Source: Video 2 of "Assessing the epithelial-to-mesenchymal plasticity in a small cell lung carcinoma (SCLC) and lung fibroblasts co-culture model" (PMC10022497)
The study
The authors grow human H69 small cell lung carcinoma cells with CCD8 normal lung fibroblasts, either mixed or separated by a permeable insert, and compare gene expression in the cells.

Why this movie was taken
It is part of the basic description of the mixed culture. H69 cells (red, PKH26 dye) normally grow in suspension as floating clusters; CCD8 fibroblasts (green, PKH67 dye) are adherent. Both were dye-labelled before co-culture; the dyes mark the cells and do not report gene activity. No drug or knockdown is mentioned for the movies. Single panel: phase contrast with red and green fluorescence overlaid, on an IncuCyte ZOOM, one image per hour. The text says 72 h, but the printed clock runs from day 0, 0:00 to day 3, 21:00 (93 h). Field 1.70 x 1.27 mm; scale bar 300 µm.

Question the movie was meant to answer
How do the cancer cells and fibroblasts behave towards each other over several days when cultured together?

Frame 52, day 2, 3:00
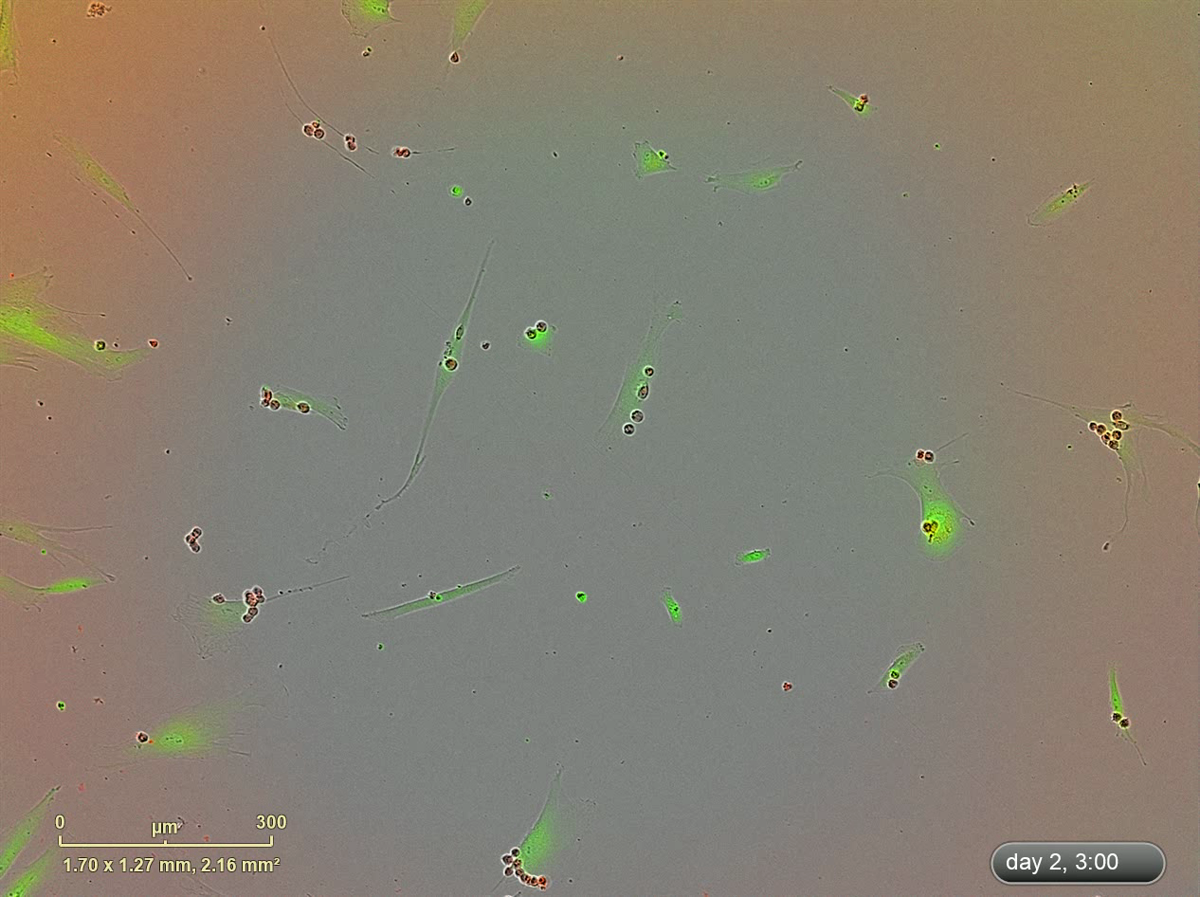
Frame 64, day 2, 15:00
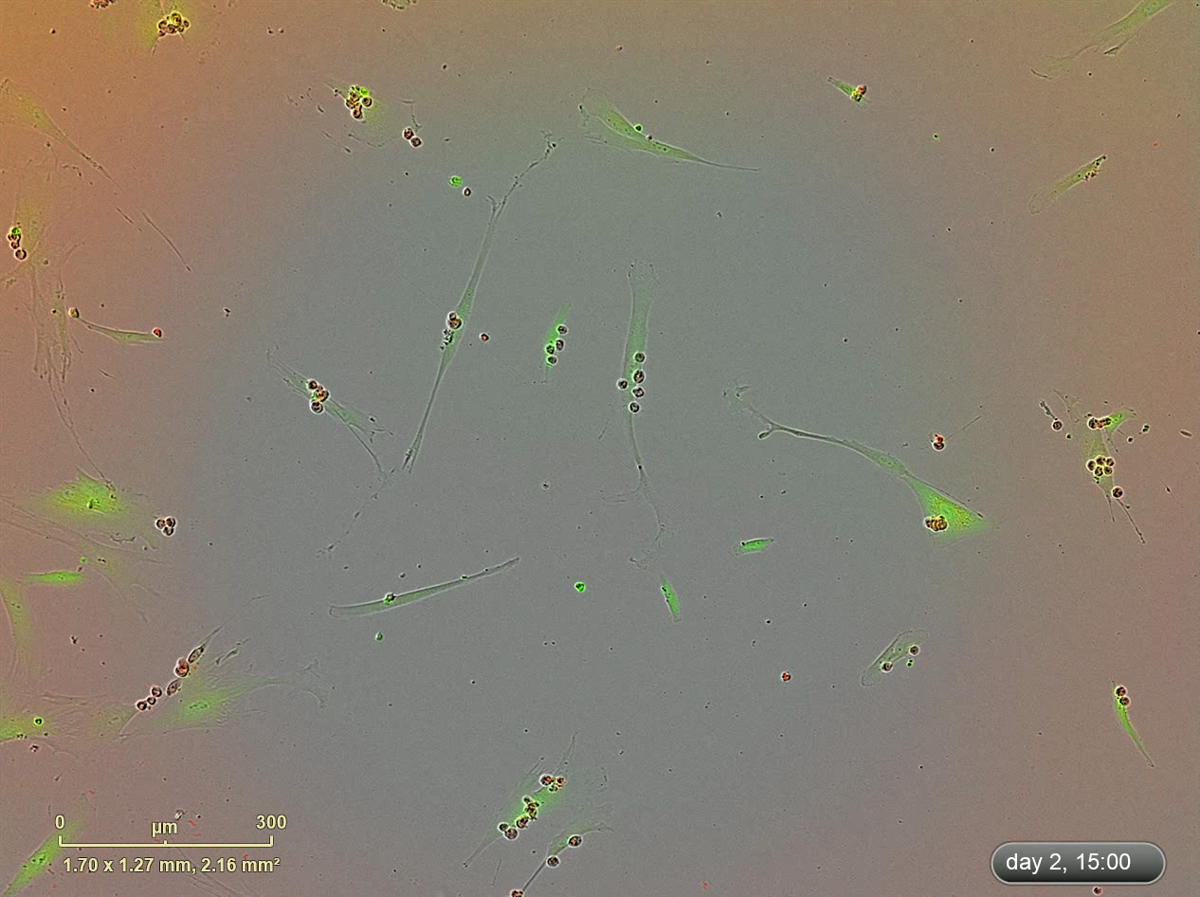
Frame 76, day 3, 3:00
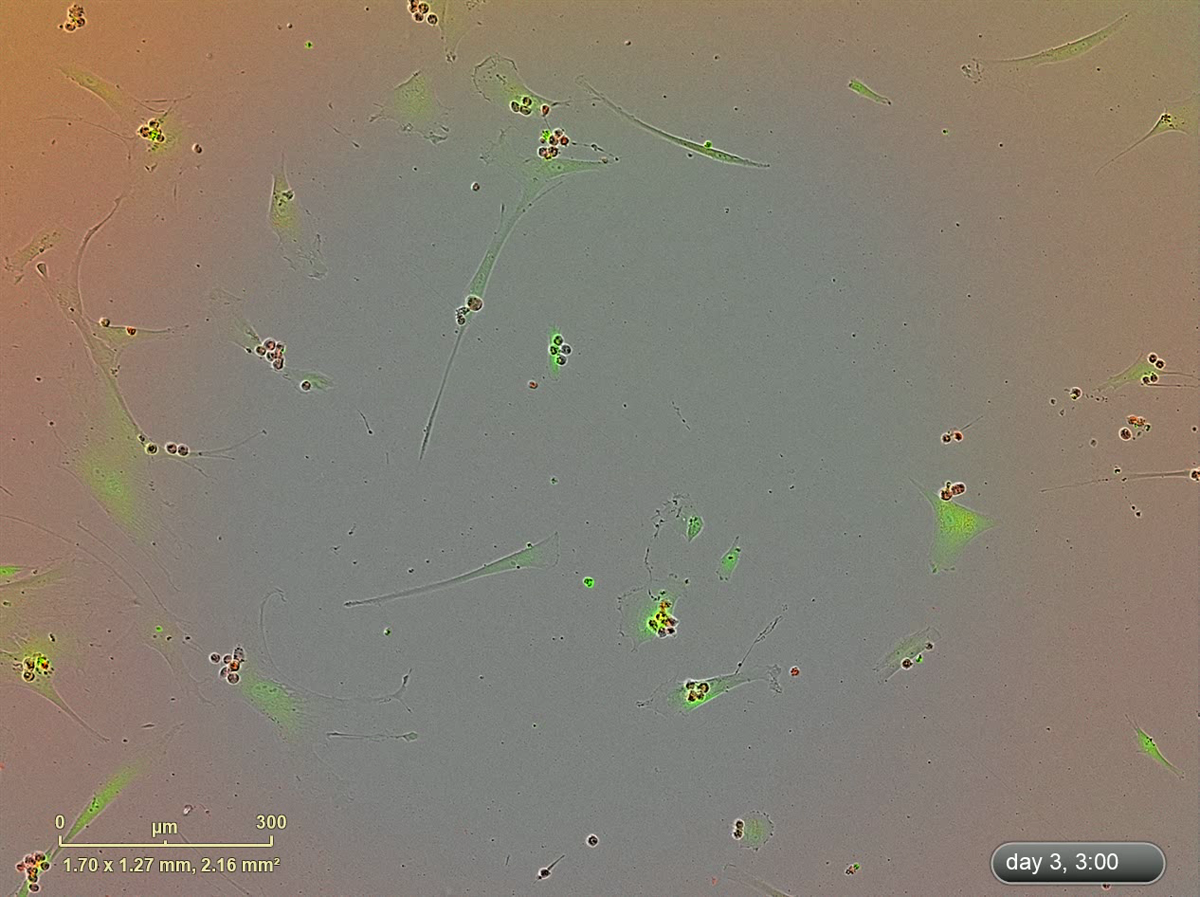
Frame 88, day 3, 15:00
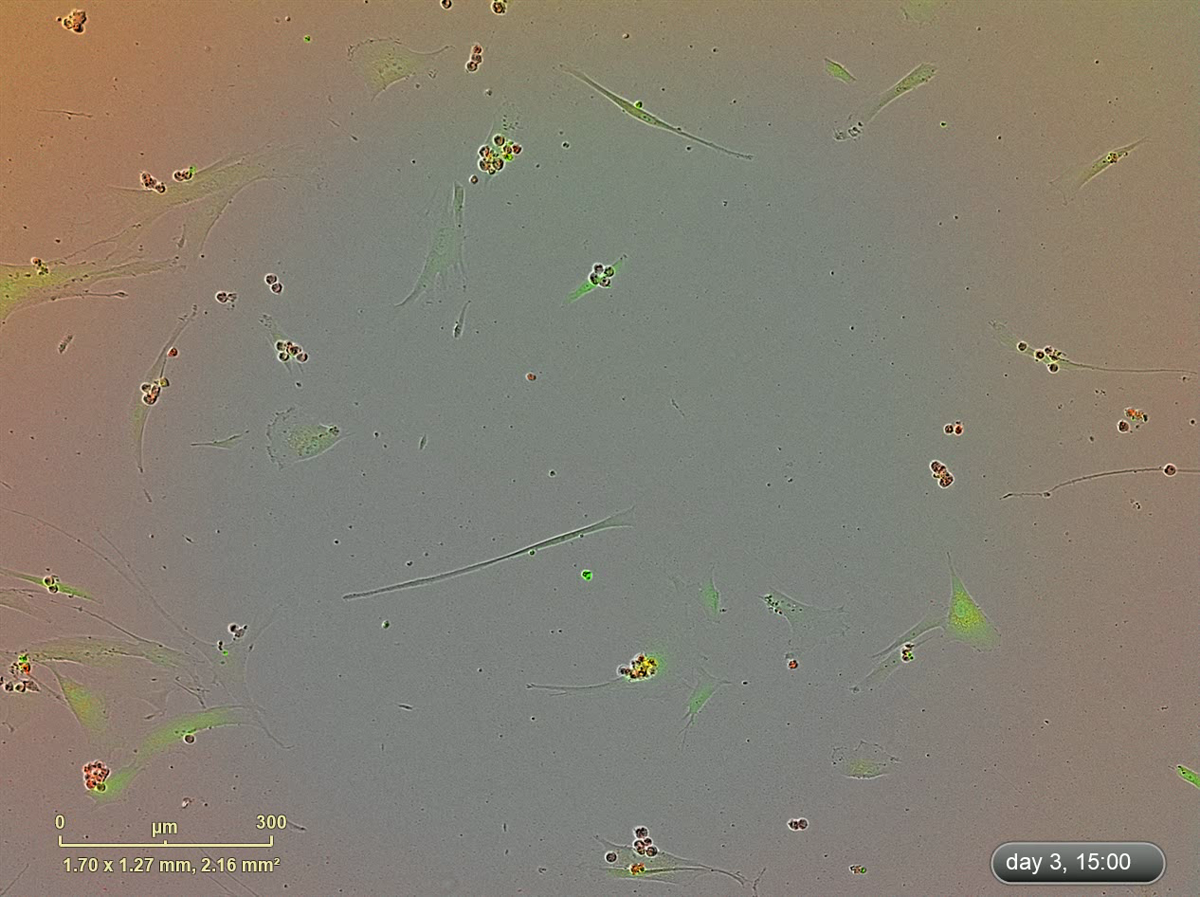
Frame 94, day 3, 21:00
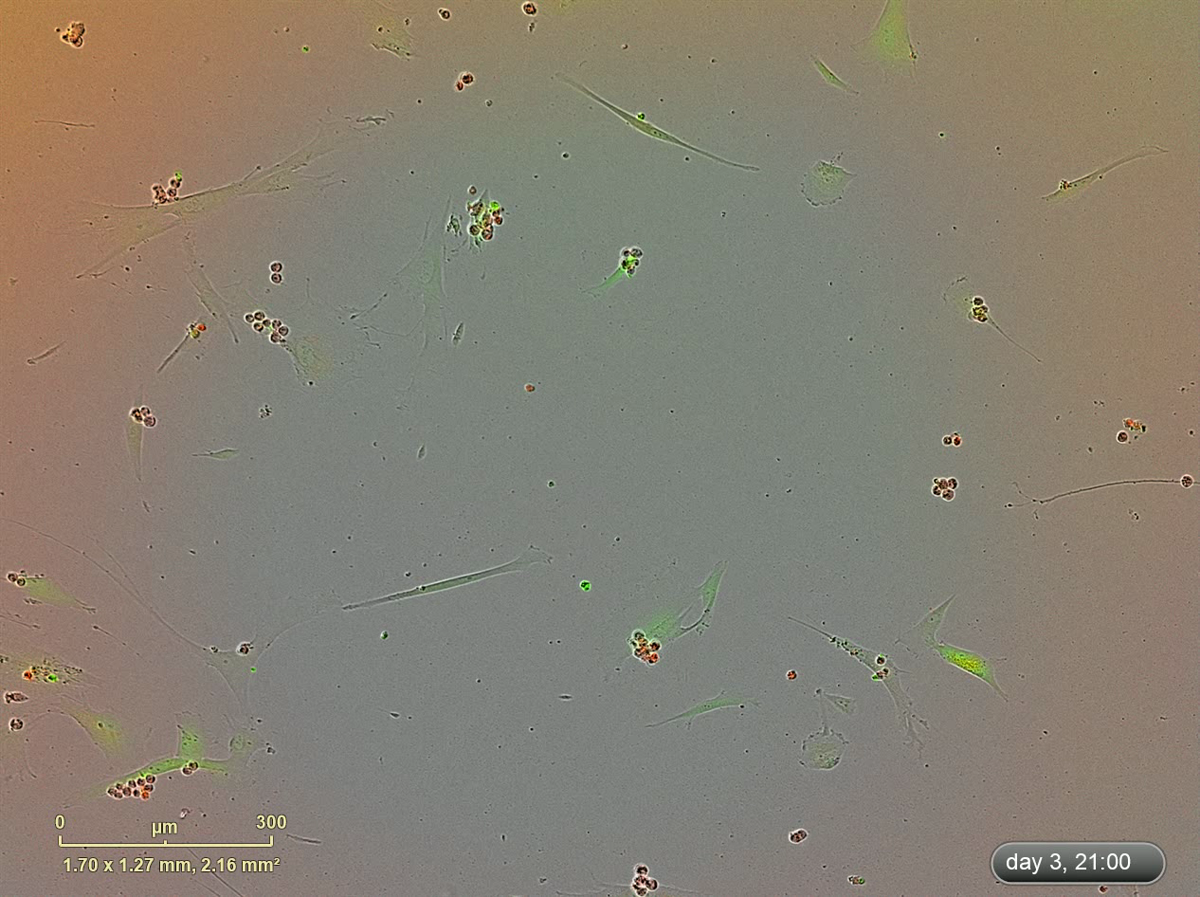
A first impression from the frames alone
A fibroblast that had shuttled locally for days switches to persistent travel just as a second fibroblast reaches it, and the newcomer then follows. Seen: for about two and a half days the central host mostly stretched and recoiled near one place. At day 2, 18:00 it was still a long spindle, and the slender fibroblast had just separated from its bright neighbour. By 21:00 the central host had contracted into a clump, and the slender cell's long curved process reached to the H69 cluster. By 23:00 the central host had moved off, with a thin strand running back toward the slender cell, which trailed behind it. By day 3, 3:00 the host had covered about 450 µm. Established: contact between fibroblasts can trigger contraction and repolarisation away from the contact (contact inhibition of locomotion). Inference: the contact, possibly made through the tumour cells, triggered the switch, giving a leader-follower pair joined by a strand. The order of contraction and contact is uncertain between 19:00 and 21:00.

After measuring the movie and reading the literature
A touched cancer-carrying fibroblast abruptly starts a long trip
In one event, a connective-tissue cell carrying five lung cancer cells, which had stayed in one small area for nearly two days, recoiled within the same hour that a second fibroblast's arm touched it and then crawled half a millimetre, but the touch cannot be shown to be the cause because the same cell also recoiled and travelled without being touched.

What is missing comes first: a contact-aligned comparison at minute resolution is needed to show cause, and hourly frames with few, overlapping contacts do not allow it. What follows is one event.

The event is real. A fibroblast carrying five H69 cells lay stretched north-south. A slender fibroblast separated from its bright neighbour by day 2, 18:00, its process still about 37 µm away. At 19:00 the process was attached to the host's flank beside the lowest cancer cell, and the host's upper end had shortened by about 60 µm by eye and 55 µm by kymograph. The full clump followed at 21:00. Contact therefore precedes most of the contraction, but contact and first recoil fall in the same hour and cannot be ordered.

The change in travel is also measurable. Net displacement was 44 µm over the preceding 43 h, then 507 µm in 9 h and 703 µm in 17 h. 'Two and a half days' of local shuttling is too long, because the host ran 272 µm in nine hours on day 0.

The causal reading is weak. The same host recoiled three times in about 58 h with no fibroblast visibly touching it, roughly a 5% chance in any hour. Its northward advance had already stalled two hours before contact. Another loaded host travelled on day 0 without any contact. Of five contacts scored by eye, two were followed by departure (this host and one at the bottom of the field) and three by joining or staying, one of them in Movie 1. Those five were not a random sample, so no rate follows.

Classical contact inhibition fits poorly. For four steps the host moved partly toward the newcomer (cosine 0.46-0.71), and its new lamella opened on that side. It then left roughly along its long axis, where a process already existed, and met two small green cells and another loaded fibroblast, which may have shaped the run. The newcomer, still joined by a strand, moved south for two to three hours, then stalled and joined a small fibroblast while the host went on. The pair was a brief tether.

I put contact-assisted recoil at about 45% and coincidence at about 35%; both are inference. A role for the tumour cells is untested. In the passages and figures opened, the paper reports cancer cells travelling with fibroblasts but no fibroblast collisions. Contraction on contact and chained movement after collision are known. What is left is a single well-timed case in a tumour-cell-loaded fibroblast.

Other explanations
1. Coincidental spontaneous recoil and travel episode, about 35%. For: 3 contact-free recoils and 1 contact-free run in the same host; a double-labelled host at right travels in frames 4-14 with no fibroblast touching it (1 other host); stalling before contact. Against: same-hour timing; the run is about 1.9 times the largest earlier 9-h displacement.
2. Later contacts drive the run, about 15%. For: the southern tail tip reaches a small green cell at frame 70, the new lamella another at 71, and a second H69-carrying fibroblast meets it at 73-74. Against: the frame 68 shortening precedes all three.
3. Classical contact inhibition of locomotion, about 5%. For: contraction after or with touch; host and newcomer separate from frame 72. Against: the first four steps point partly toward the newcomer, a lamella forms on its side, and the process stays attached.
4. Artefact, under 1%: jitter was removed, frames 66-77 are distinct, only frame 95 is a duplicate, and the cells are directly visible in phase contrast.

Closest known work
Nearest: PMC5161303 (opened in passages), a model and summary of collision outcomes: reversal, sticking, walk-past and chaining (a pair migrating together). Same: a joined moving pair after contact. Differs: head-on collisions on stripes, no cargo cells.
PMC4761371 (opened in passages), review of contact inhibition: fibroblast contact, adhesion, tension, contraction. Differs: contraction at the touched leading edge and repolarisation away; here the far end shortens and the first steps are not away.
PMC6589087 (opened in passages): collision kinematics; fibroblasts not repelled on meeting epithelial cells. Differs: cell types and minute-scale alignment.
PMC6342997 (opened in passages): cancer cells adhere to and migrate on fibroblast protrusions. Differs: no fibroblast-fibroblast contact analysis in those passages.
PMC3773336 (abstract only): micropatterned collision assay.
Left as new: one example of a tumour-cell-loaded fibroblast leaving a long local phase in the hour of a side-on contact.

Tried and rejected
- Accumulated whole-image phase correlation drifted, and one attempt failed on a library argument; a fixed green dot was used instead.
- The automatic cluster track lost the host after frame 71; later positions are hand-read.
- Automatic H69 linking (6-h median 26 µm, 95th percentile 108 µm) includes probable link swaps and served only to choose episodes.
- A contact-free example I first used (left host, frames 28-38) is withdrawn: it is separating from another fibroblast with a strand between them, so it is not contact-free.
- Kymograph lower edge and lengths discarded because the strip includes the fiducial dot.
- Literature searches for retraction-induced migration and contact-stimulated fibroblast motility gave no closer match.

